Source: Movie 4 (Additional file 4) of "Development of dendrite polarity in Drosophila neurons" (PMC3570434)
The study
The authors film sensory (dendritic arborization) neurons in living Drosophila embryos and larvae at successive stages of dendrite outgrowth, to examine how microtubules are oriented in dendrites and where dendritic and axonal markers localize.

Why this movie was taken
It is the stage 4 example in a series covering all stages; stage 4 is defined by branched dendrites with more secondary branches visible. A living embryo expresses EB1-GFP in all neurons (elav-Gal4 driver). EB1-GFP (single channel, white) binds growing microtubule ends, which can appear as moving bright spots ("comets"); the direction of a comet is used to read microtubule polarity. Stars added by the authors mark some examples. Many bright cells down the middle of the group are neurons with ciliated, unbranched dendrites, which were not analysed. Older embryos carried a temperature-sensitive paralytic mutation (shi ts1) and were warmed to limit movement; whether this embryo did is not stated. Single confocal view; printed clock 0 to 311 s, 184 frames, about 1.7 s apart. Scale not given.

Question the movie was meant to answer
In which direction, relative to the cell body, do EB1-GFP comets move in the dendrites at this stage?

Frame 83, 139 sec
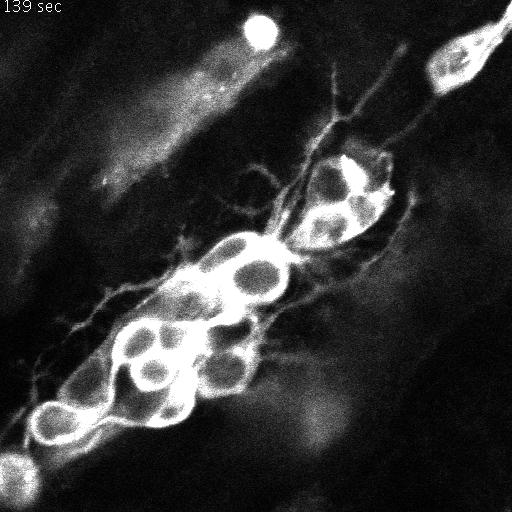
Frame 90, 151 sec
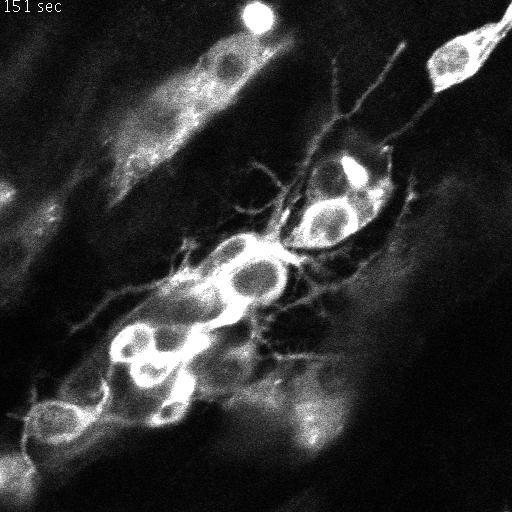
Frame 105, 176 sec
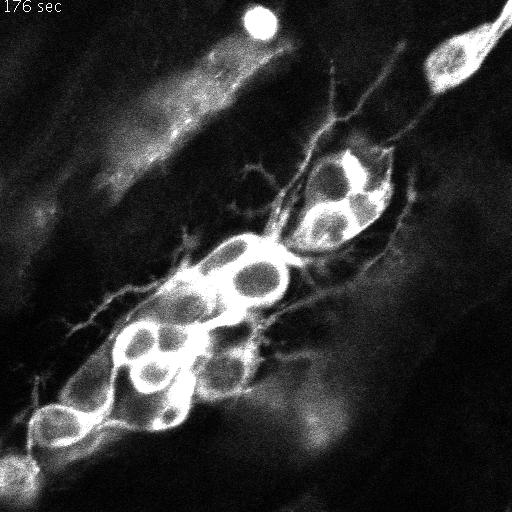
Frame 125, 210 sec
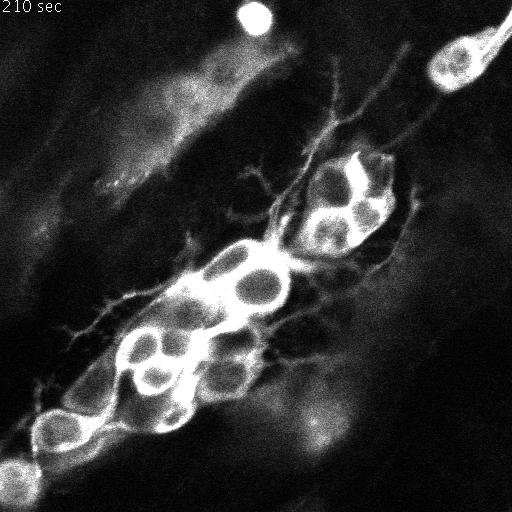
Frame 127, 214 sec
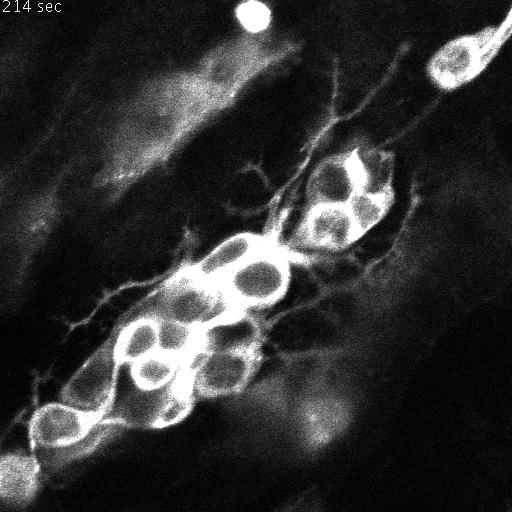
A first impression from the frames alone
Inward EB1-GFP comets repeatedly start just below the same branch point. Seen: the notes tracked separate inward runs on the main shaft that first became visible just below the fork at about 122, 161, 180 and 275 s (the last starred by the authors). No matching comet was followed through either fork arm beforehand. Established: dendritic branch points in these neurons have been reported as sites of local microtubule nucleation and direction control. Inference: the branch point may already be a nucleation or rescue site in the embryo, so minus-end-out microtubules could be seeded locally instead of growing in from the arms. The alternative is that comets come down the thin, slightly out-of-plane arms unseen.

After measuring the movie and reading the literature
Inward comets do not share one fork origin
In one fly embryo dendrite, four inward-moving microtubule-end spots said to start just below a fork first appear at four different places, three of the four well below it, including one at a small side spur, while a bright spot was also seen arriving at the fork down an arm.

Dendrites of mature fly sensory neurons contain microtubules whose growing ends point toward the cell body. One published route in larvae is local nucleation at branch points. The first reader saw inward EB1-GFP comets in a stage 4 embryo appear four times just below one fork and suggested that this fork is already such a site.

What could not be tested comes first. There is no volume imaging, no nucleation marker, and four to six starts in one cell are too few for a clustering test. Tracing the four reported runs back into the arms was not significant for any of them. The cause of every start is therefore untested.

All four runs are real. After re-alignment, kymographs and a detector calibrated on shuffled frames recover them. But they first appear 9, 29, 22 and 38 pixels below the fork: one of four is near the fork, three are not. All four do lie in the upper part of the shaft.

The near-fork run is compromised. A bright comet comes down the right arm and reaches the fork at frames 69-70, as that run appears. The reader had noted no arm comet. A second, slower shaft run traces back onto the right arm over 20 frames above every null line, though not over 10. Which run the arm comet becomes is unresolved, and no track was followed unbroken.

The third start coincides with a one-frame focus step, shaft brightness rising from 117 to 153. The second has no such step and stays unexplained. The first two runs are dim (12 and 14 grey levels); in the arms injected comets of 10 were never recovered and of 15 about half the time. The last two (39 and 47) should have been seen in an in-focus arm and were not, which counts for local starts.

The fourth, starred by the authors, is the most interesting. From frames 155 to 162 a spot sits nearly still beside the shaft at a small spur, then moves inward. It may start there or enter from the spur.

In four other movies, one hand-chosen fork each, inspection showed no obvious cluster below the fork; one was unusable, and two had tracks running through.

The source paper reports direction only (figures 1 and 2). Starts at branch points, shafts and marked endosomes are known in larvae.

I conclude, at about 75%, that these four runs do not reveal one repeated start site at the fork. Fast z-stacks with a nucleation marker would decide the spur.

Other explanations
1) Nucleation or rescue at the main fork, repeatedly: about 10%. For: f69 and f81 runs appear within 10 px; published larval branch-point nucleation; no unbroken arm-to-shaft track for any of the four. Against: 3 of 4 appear 22-38 px away; an arm comet reaches the fork at f69-70. 2) Separate local starts at scattered shaft sites or side spurs: about 15% as the explanation of most runs; for the starred run alone, local start versus entry from the spur or an out-of-plane process is roughly even. For: bright, not seen in the arms or in the shaft above (injected amplitude 45 found 15/15 at +5-35 px); spot nearly still for f155-162. Against: a single plane cannot exclude entry. 3) Pure noise: rejected, runs last 9-22 frames above the shuffled-frame threshold. 4) Registration error: unlikely to create runs, which are visible in raw frames for the cases viewed, but drift around f93-97 makes linking there unsafe.

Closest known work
Nearest opened: PMC7067398 (passages read): larval Drosophila da neurons, nucleation sites concentrate at branch points and new EB1 comets start from Rab5/Wnt puncta. Same cell family and readout; differs in stage and in having markers. PMC13739272 (passages read): comets starting at Rab11 puncta in shafts or branch points of first-instar c4da neurons, 10/58 comets, 10/10 of these retrograde; says starts in shafts, at branch points and tips are known. PMC7394546 (passages read): gamma-tubulin at a fraction of branch points; cites retrograde starts in dendrites. Seen only as search abstracts: PMC5940173, PMC11703082, PMC7375809. Left as new: at most the single unresolved start at an embryonic side spur; a few searches found no paper mapping start sites at embryonic forks, which is weak evidence of absence.

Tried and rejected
Per-position z-score kymograph dominated by focus steps, replaced by ratio-normalised one. Back-extrapolation of the four reported runs into either arm was not significant for any. Power in the +40-75 px zone was low (0-1/15 at amplitude 15, 6-10/15 at 45), so no claim there. Clustering statistic not computed: too few starts. Automatic position at f163-167 locked on the printed star, discarded. Duplicate frames: none.

